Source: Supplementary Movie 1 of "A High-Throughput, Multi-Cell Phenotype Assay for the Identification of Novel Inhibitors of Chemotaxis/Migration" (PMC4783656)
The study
The authors build a 1536-well plate assay in the social amoeba Dictyostelium discoideum to screen small molecules for effects on chemotaxis and migration. A GFP reporter, read by a laser-scanning plate cytometer, is the readout; selected compounds are then tested on Dictyostelium, human neutrophils and hepatoma cells.

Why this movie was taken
It belongs to the basic description of the assay and shows the reporter strain under the microscope. AX4 cells carrying GFP under the control of the prespore cotB promoter are kept in starvation buffer; no test compound is mentioned. Green therefore reports cotB promoter activity. Three panels show the same field: left, GFP (fluorescent confocal); middle, differential interference contrast (DIC); right, merge. No clock or scale bar is visible in the frames supplied, and the frame interval, total duration, time since starvation and scale are not stated for the movie.

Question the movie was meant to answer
How do the cells behave and arrange themselves during starvation, and when and where does the GFP signal change?

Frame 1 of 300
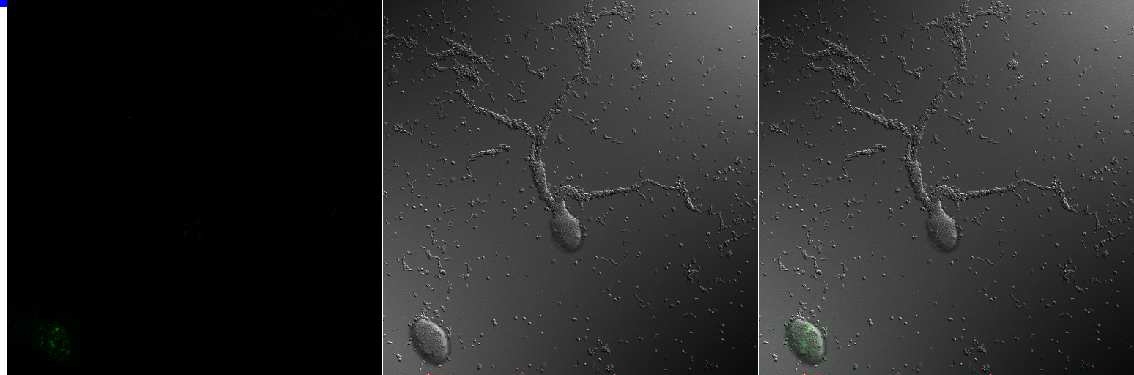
Starved Dictyostelium amoebae stop living as single cells and gather into a multicellular body. In established work, starving cells sense extracellular cAMP through receptors such as cAR1, move up its gradient and release more cAMP, so waves relay outward; polarised cells adhere head to tail in streams that drain into a mound. There, cAMP signalling and cell contact, acting through transcription factors such as GBF, drive cells toward prespore or prestalk fates (PMC6598861 on cAMP induction of prespore genes). CotB encodes a spore coat protein, so GFP from its promoter marks entry into the prespore programme, and the assay uses it as a late readout that cells have managed to aggregate. The movie asks when and where that switch happens.

Filming starts well into aggregation, with two aggregates at different stages. The central one is still recruiting: branched streams of cells converge on it, and it shows no GFP above background. The other is a compact, smooth-edged oval with only a few loose cells trailing nearby, and a scattered subset of its cells already glows faintly. Stream cells and the many solitary amoebae are dark. The promoter thus appears to come on after cells pack together, probably first in the more advanced mound, though one frame cannot establish the order.

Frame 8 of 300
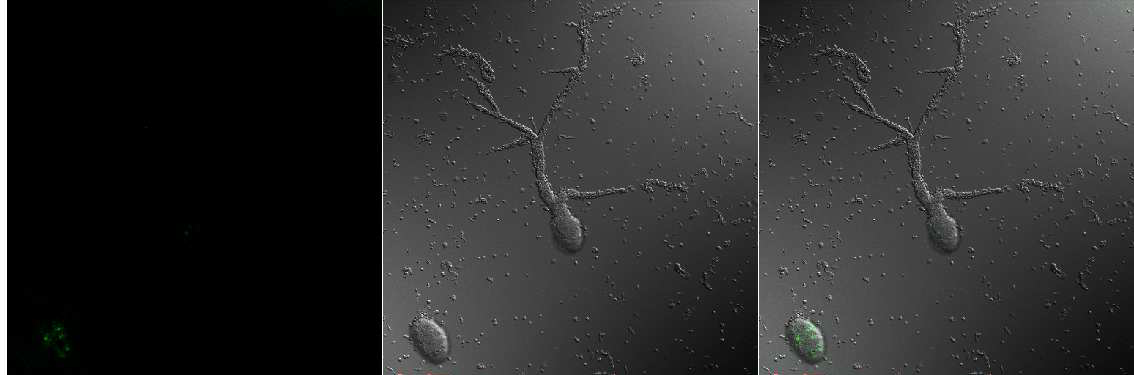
The central aggregate is draining its territory: cells at the stream ends move inward and loose groups are captured. A detached file of cells beside the trunk has moved over and joined it as a side branch, ragged clusters at the far upstream end have tightened into continuous files, and the stream on the opposite side has lost its outer tail. This fits cells following cAMP relayed by stream cells, so that a stream attracts neighbours along its length, with adhesion then holding them in line. The neck thickens where branches meet the mound, while the mound itself barely grows yet. A near-threshold speck now recurs at one place in its body, possibly a first expressing cell.

In the compact mound, a few cells become modestly brighter, and the expressing cells move together in one direction, across the short axis and away from the central aggregate, by roughly a third of a cell width per frame. The outline stays put, so this is a flow of cells inside the mound rather than drift of the whole body. It resembles the rotational movement known from other mounds (PMC9623536), with the return path probably above or below the confocal plane.

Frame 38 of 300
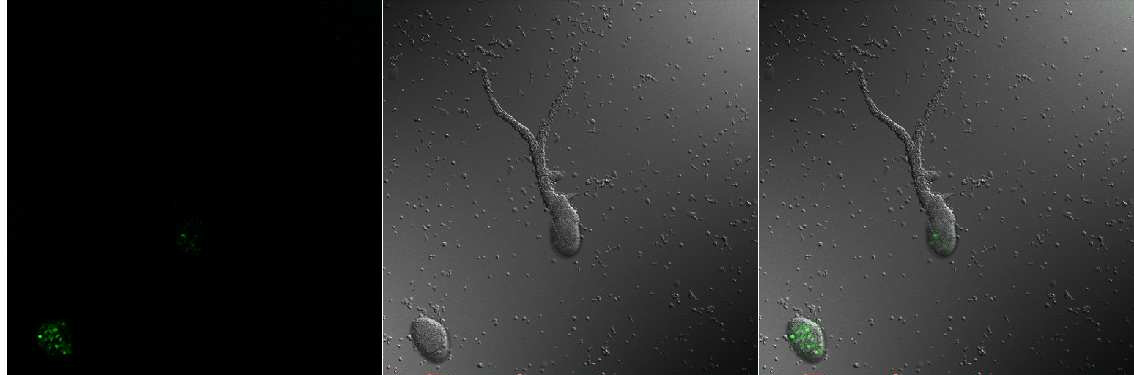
The central mound is now entering the prespore programme while still recruiting. The near-threshold speck there has become a small, persistent group of cotB-GFP cells in the mound body, whereas the streams feeding it stay dark. Expression therefore does not wait for recruitment to finish. Cells probably need local conditions inside the mound, such as close contact and sustained extracellular cAMP, though time since packing could also explain the lag behind the compact mound. That mound now has more and brighter GFP cells at almost unchanged size, so promoter activity is probably raising the signal as GFP accumulates. Its cells keep flowing across the short axis at about the same speed, crossing the mound in some 20 frames.

The streams drain unevenly. Small branches on one upstream arm merge into a single thick file whose far end then retracts, while the other arm thins and frays. The side stream breaks partway along around frame 18, but most of it is not lost. The inner part shortens into a spur at the neck. The front of the outer part turns toward the trunk and docks on it as a second spur by about frame 32, leaving a small clump and loose cells behind. A severed file can thus still be guided in, probably by cAMP from the trunk, although no signal is imaged here.

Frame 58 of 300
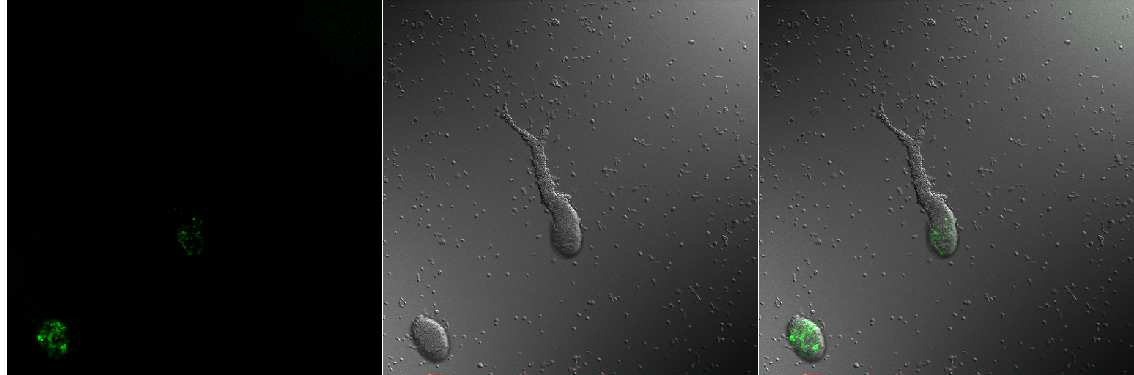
The central aggregate is pulling in its last streams while more of its packed cells enter the prespore programme. One upstream arm frays and shrinks to a short stub, and the other shortens steadily toward the fork. Beside the neck, the two spurs left by the broken side stream are drawn in, and a trailing clump closes on the trunk and joins it. Some cells drain inward along the trunk, but the upstream ends also leave scattered amoebae and small clumps behind, so not every lost stream cell is recruited. The mound's footprint barely grows; incoming cells may be packing into the thick trunk or adding height.

Inside this mound, cotB-GFP cells spread from a small group to much of the body, interspersed with dark cells. Such intermixing fits the known "salt-and-pepper" onset of cell fates before sorting, although dark cells may simply be late. The streams remain essentially dark, with only near-threshold specks at the neck.

The compact mound keeps brightening at constant size. Its patches and dark gaps shift because expressing cells are still flowing together across the mound, as fast as before. This collective motion is not yet evidence of sorting.

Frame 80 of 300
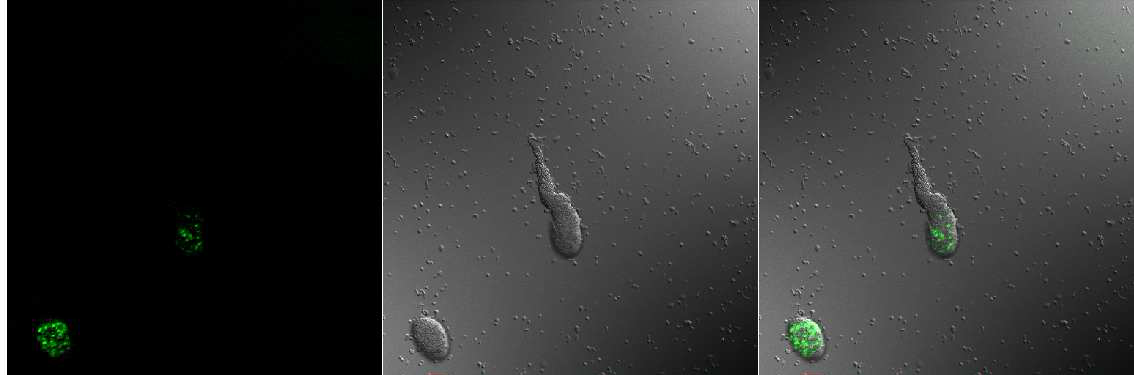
The central aggregate is finishing recruitment. Its remaining fork is gone, and the single trunk loses roughly a third of its length as its far end retreats steadily toward the mound. The trunk stays a cohesive file, so most of its cells are probably still moving inward together, held by adhesion and guided by the mound's signals. The clumps left upstream loosen into solitary amoebae, which stay dark. Those cells are starved too, so starvation alone has not switched on cotB in them.

In this mound, cotB-GFP cells brighten, especially in a cluster along one flank that persists over the later part of the interval. Dark cells remain among them, and the neck carries only faint specks. Expressing cells in the body creep toward the neck, by about one cell width over the interval, so they are moving slowly against the direction in which the stream arrives. The cluster could be early sorting, local induction or simply cells in the confocal plane.

The compact mound's GFP gaps fill in, leaving finer mottling at unchanged size. More resident cells are probably crossing the detection threshold, while the flow across the mound continues and keeps renewing the pattern in view. Neither mound shows a tip or a clear prestalk–prespore boundary yet.

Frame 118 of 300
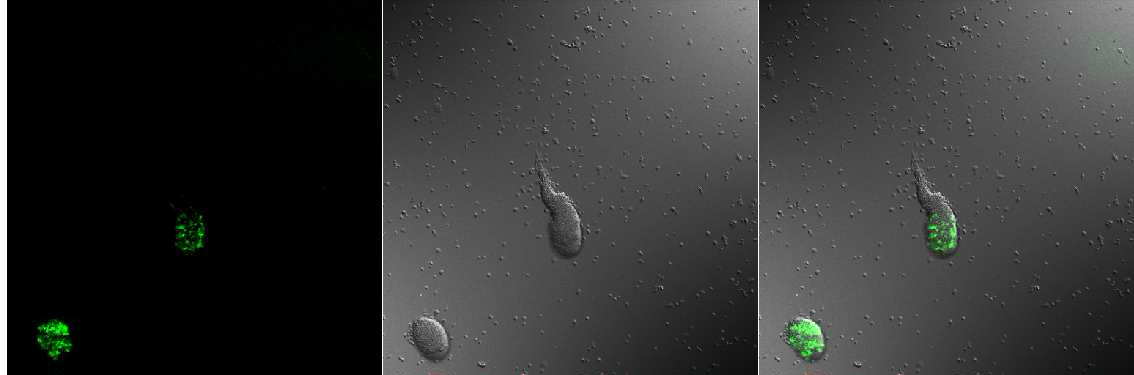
The central aggregate is absorbing the last of its stream while prespore expression spreads through the cells already packed inside. The trunk keeps shortening, and its far end thins to a frayed wisp, leaving a few amoebae behind. Nearer the mound it stays thick and begins to blend into the body, so cells are probably still entering as a cohesive group.

CotB-GFP cells now fill much of this mound and are brighter, yet the signal falls off sharply at the neck, where only isolated faint specks appear. The most recent arrivals therefore remain mostly dark, supporting a delay between joining the mound and expressing cotB. The flank where the cluster formed stays about one and a half times as bright as the body average, even as the rest fills in, so earlier or stronger induction there remains possible. Expressing cells in the body still creep toward the neck.

The compact mound keeps brightening at constant size. Its signal looks ring-like and then banded late in the interval, because a bright group of cells comes into view at one side and is carried inward. Such a travelling group is part of the collective flow, which has slowed to about two thirds of its early speed, and not a sorted zone. Neither mound has formed a visible tip.

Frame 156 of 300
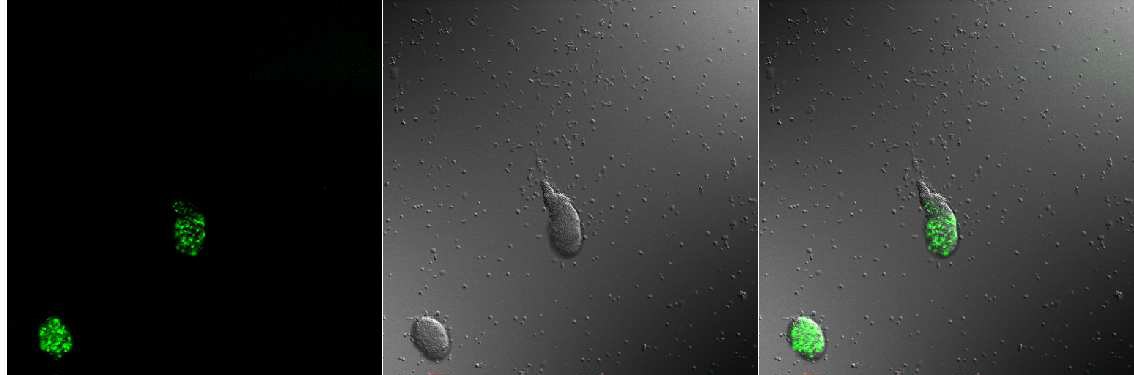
The prespore programme now reaches the last cells to join the central aggregate. The isolated specks at its neck multiply and brighten into a small group of cotB-GFP cells, most clearly late in the interval. The group builds up in place and a dark zone persists between it and the body, so its cells are probably late arrivals switching on the promoter there after a delay, rather than expressing cells moving up from the body. Expression does not simply decline with distance; a still later start, a different local fate or the confocal plane could explain the sparse zone.

The trunk meanwhile shrinks to a short tapering stub, its wispy end leaving a few more dark amoebae behind. In the body, GFP cells become brighter and more evenly spread among dark neighbours, and they continue to creep toward the neck by one to two cell widths.

The compact mound's bands are carried across and replaced by a fine mosaic at steady size, so they were not lasting sorting. Its signal rises by about a quarter, as GFP keeps accumulating, while the flow of cells slows to about half its early speed. No tip is visible in either mound.

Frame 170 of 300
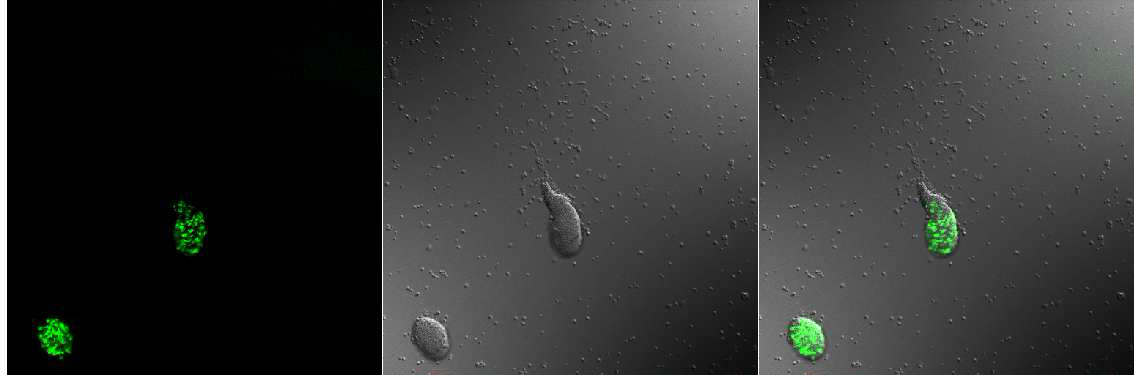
The newest part of the central aggregate is becoming continuous with the rest of its prespore population, but along one flank only. CotB-GFP cells begin to bridge the sparser zone on the side where the side stream once entered, while directly below the neck group a dark gap remains. This weakens the idea that the whole zone held cells set on a different fate. Cells on the bridging flank have probably switched on the promoter late, or expressing cells have crept up from the body, which is still moving that way; without tracking individual cells, the two cannot be separated. The neck remains dimmer than the body, as expected if its cells started later.

Recruitment has nearly stalled: the tapering stub barely shortens, and the loose amoebae beyond it remain dark.

The compact mound still gains some GFP, just under a tenth over the interval, so its cells have not stopped accumulating reporter. They continue to flow in one direction within a constant outline, more slowly than at the start. Neither mound shows lasting sorting or a tip.

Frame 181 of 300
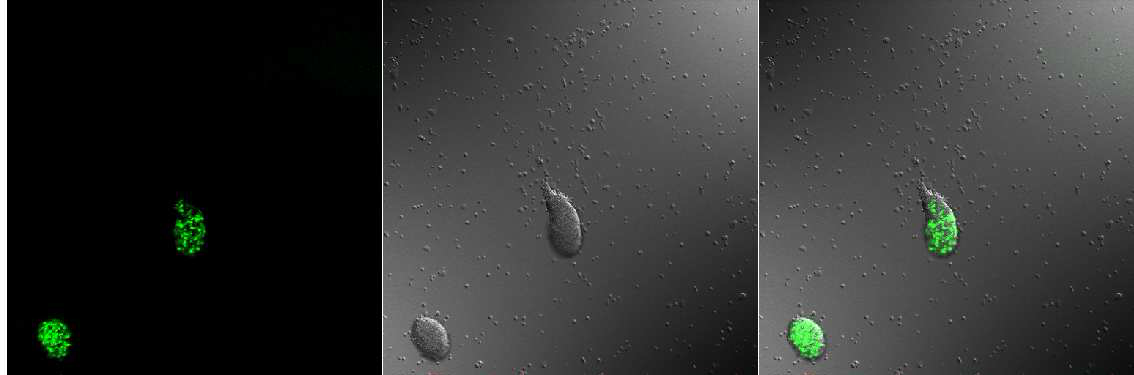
The central aggregate is rounding up: the stub blends further into the body, so the bent outline becomes more of a smooth teardrop with a short frayed point. The stub's last packed cells are probably being drawn in by adhesion and continuing chemotaxis, though the change is small. The wispy file beyond it loosens, and the amoebae left there stay dark, in keeping with cotB needing more than starvation.

The prespore population advances a little. The small group of cotB-GFP cells at the neck brightens in place, and the bridge along the flank holds and strengthens slightly. The dark gap directly below the neck group does not fill, so late induction, a different fate and focal position all remain possible there.

In the central body, expressing cells still creep toward the neck, about a third of a cell width over this short interval. In the compact mound they keep flowing the same way across the short axis, and overall signal rises only slightly. The outlines are steady, so these are movements of cells inside the mounds. Neither shows lasting sorting or a tip.

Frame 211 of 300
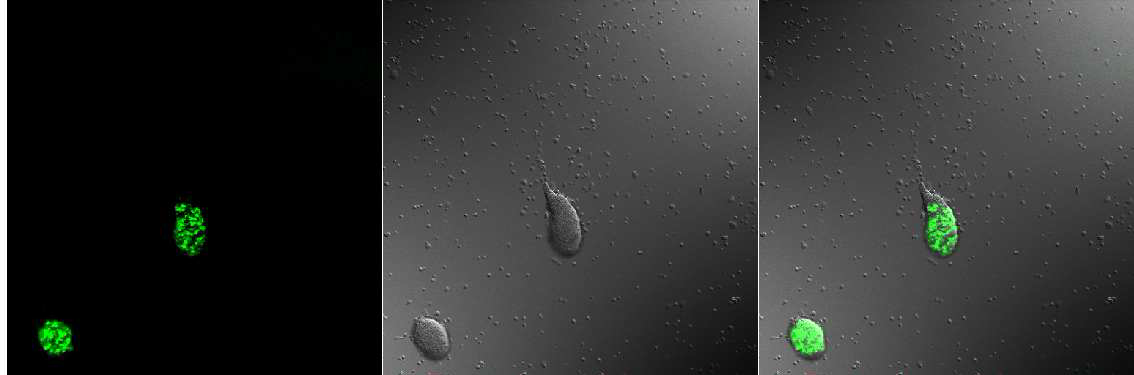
The central aggregate is knitting its late-joining cells into the main prespore population. The cotB-GFP group at the neck brightens in place until about frame 198, and on the flank already bridged the zone fills until group and body are nearly continuous. The gap directly below the group starts to narrow late in the interval: the group begins to shift inward as the body's expressing cells creep toward it. A separate fate for the whole zone now looks less likely. Late promoter activation explains the group's growth in place, while slow cell movement probably helps close the gap. The outermost tapered point stays dark, perhaps because it holds the newest arrivals or cells that have not taken the prespore route.

Recruitment is now marginal: the frayed cells beyond the point thin into a slender, loose file, while the body keeps its teardrop outline. The solitary amoebae remain dark.

The compact mound keeps its size and looks slightly brighter, its GFP gathering into coarser patches that drift in the same direction as before. This is continuing collective flow; without a stable boundary or a tip, it is not yet evidence of sorting.

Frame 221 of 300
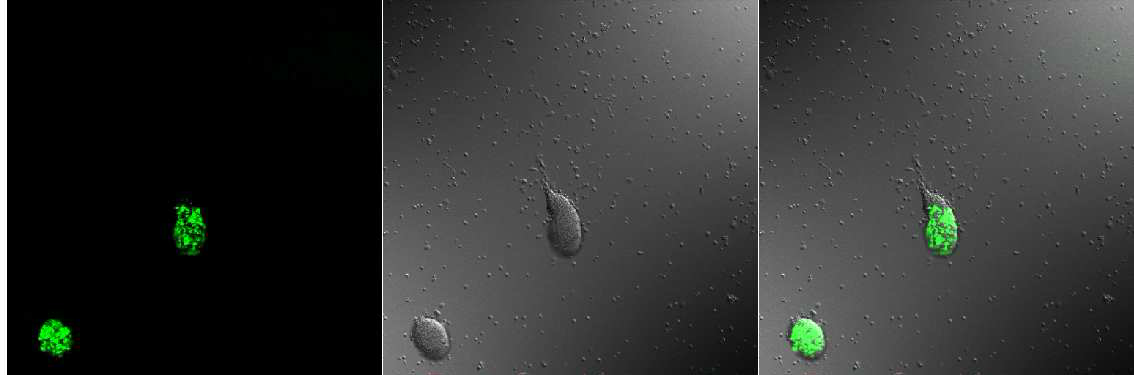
The late-joining cells of the central aggregate are now part of its main prespore population. The cotB-GFP group at the neck stops being a separate island: it shifts inward by part of a cell width while the gap beneath it fills, so it joins the body on both flanks with only small dark gaps between. Body cells are still creeping toward it. The join therefore probably combines cell movement from both sides with late promoter activation, and a lasting separate fate for that zone becomes unlikely.

GFP ends below the tapered point, whose packed cells stay dark. They may be the newest arrivals or cells not taking the prespore route; a prestalk identity cannot be read from missing cotB signal, and the taper could also lie partly outside the confocal plane. The sharpness of that edge should not be over-read, since faint signal is poorly preserved in this compressed movie. The slender file beyond persists with little net inward movement, so recruitment adds almost nothing now.

The compact mound brightens by nearly a tenth at steady size, and its patches still drift in the same direction, now at about a third of the early speed. Neither aggregate shows stable sorting or a tip.

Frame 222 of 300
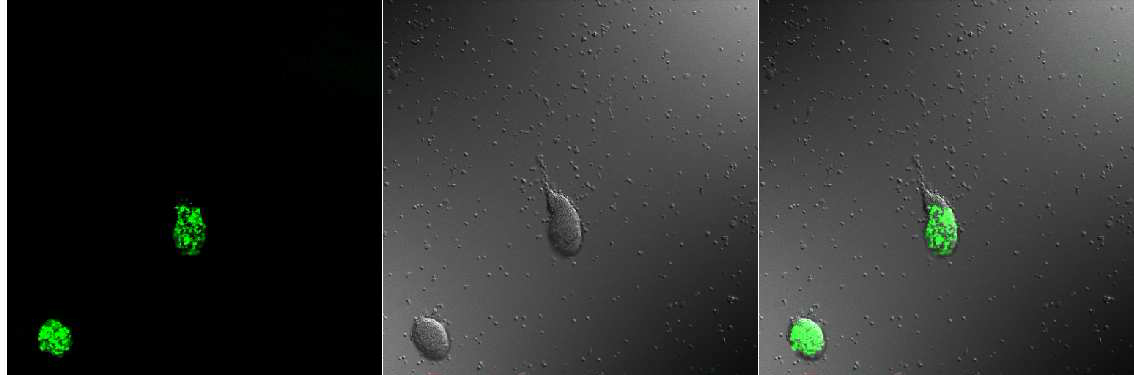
Neither aggregate changes clearly over this single-frame step. In the central one, the main cotB-GFP patches stay recognisable: the bright cluster low in the body, the dark gaps around it and the join between neck and body all hold, with only slight local shifts. That continuity suggests the mosaic mostly reflects real groups of expressing and dark cells, which move little within one frame. The larger rearrangements noted earlier would then come from many small movements adding up, though drift through the confocal plane could still contribute.

The packed cells at the tapered point remain dark, and the slender file beyond shows no clear inward movement, so recruitment is still essentially stalled. The compact mound keeps its outline and overall signal, with only small changes in its patches. The solitary amoebae stay dark. One step is too short to judge GFP accumulation, and no sorting or tip is visible.

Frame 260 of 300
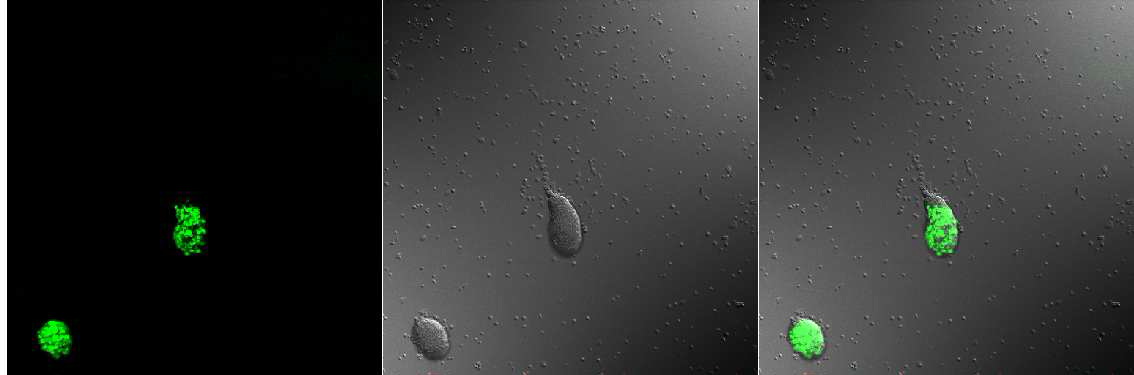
Both aggregates are now consolidating a prespore population they have already assembled rather than adding cells. In the central one, cotB-GFP becomes denser and somewhat brighter across body and neck, and the join between them holds throughout, so the neck's late-joining cells now look like part of one continuous mosaic. GFP is probably still accumulating in cells that switched on earlier, with some further cells crossing the detection threshold. Small dark gaps persist and shift slowly along with the expressing cells, which creep about one cell width toward the neck over the interval.

The packed cells at the tapered point still lack clear GFP. If they were only late arrivals, some signal might have been expected by now, but a different fate or focal position remains equally untested. Beyond them, the slender file loosens into separate dark amoebae, suggesting its cells are losing contact rather than being recruited.

The compact mound's patches merge into a fuller signal at constant size, again arguing against sorting. Its cells still flow in the original direction, but at only about a fifth of the early speed, so the collective movement is running down. Neither mound has a tip.

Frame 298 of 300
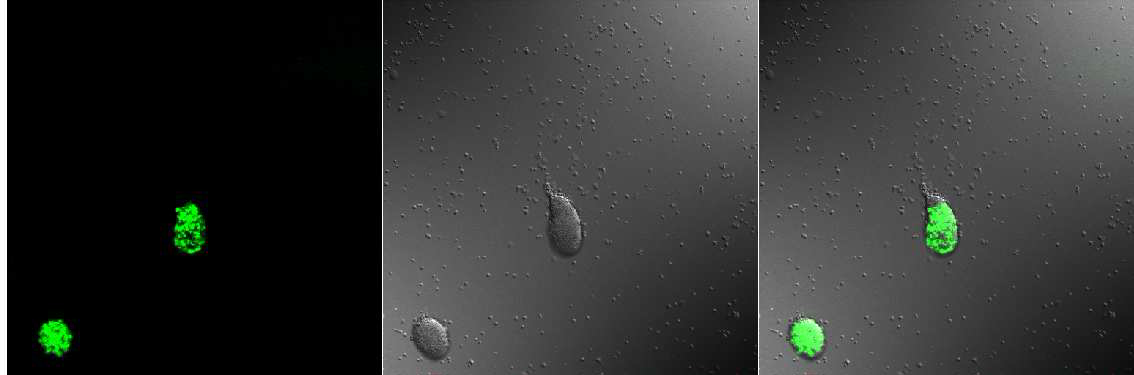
CotB-GFP reaches the base of the tapered point of the central aggregate. The signal, which ended below the point, now extends a little way into it: faint specks there become a small, brighter cap that persists through the later part of the interval. Expressing cells just below also creep toward the point, by a distance close to the small advance of the cap. Movement could therefore account for it as well as late promoter activation in the packed cells already there. The extreme point stays dark, so its fate remains open.

In the body, dark gaps shift only slightly within a dense mosaic, and the overall signal rises just a few percent. The compact mound keeps its size and evens out, and it still brightens by nearly a tenth, an underestimate because its brightest cells now saturate the display. Its flow of cells has become very slow. A thin line of dark amoebae still trails from the point without clear inward movement.

Across the movie, clear cotB-GFP appears only in packed cells and, in the central aggregate, lags behind their arrival, while solitary starved amoebae stay dark. That makes it a plausible late readout of successful aggregation. Filming ends before stable sorting or a tip is visible.

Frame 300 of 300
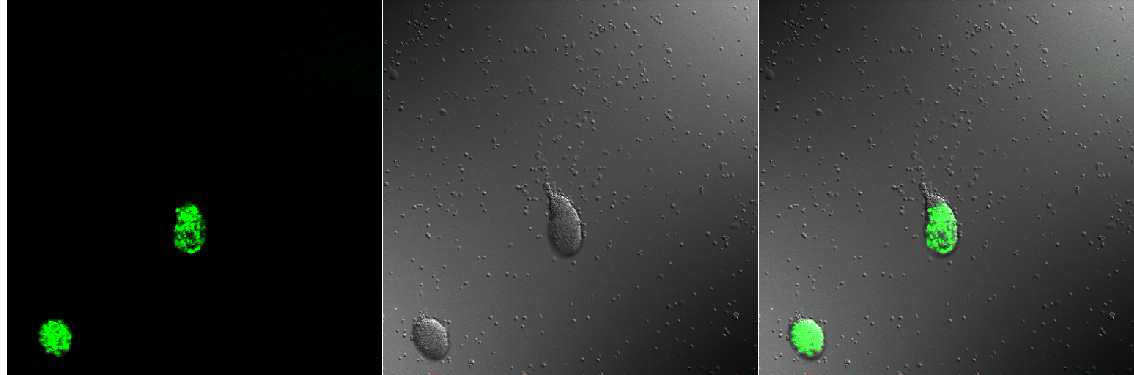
Neither aggregate changes clearly over these last two frames. In the central one, the small cap of cotB-GFP cells at the base of the tapered point stays in place, as does the join between neck and body, while the extreme point remains dark. Dark gaps low in the body shift only slightly, so the mosaic probably still reflects expressing cells lying among non-expressing or weakly expressing neighbours, moving little at this time scale. The compact mound keeps its size and dense signal, and the trailing amoebae remain dark and unrecruited.

The movie therefore ends with two mounds rich in prespore cells, but without a tip or a stable prestalk–prespore boundary. The link between packing and cotB expression is a correlation here: nothing in the movie separates the effects of cell contact, extracellular cAMP and time since joining, and the fate of the cells without signal remains unknown.

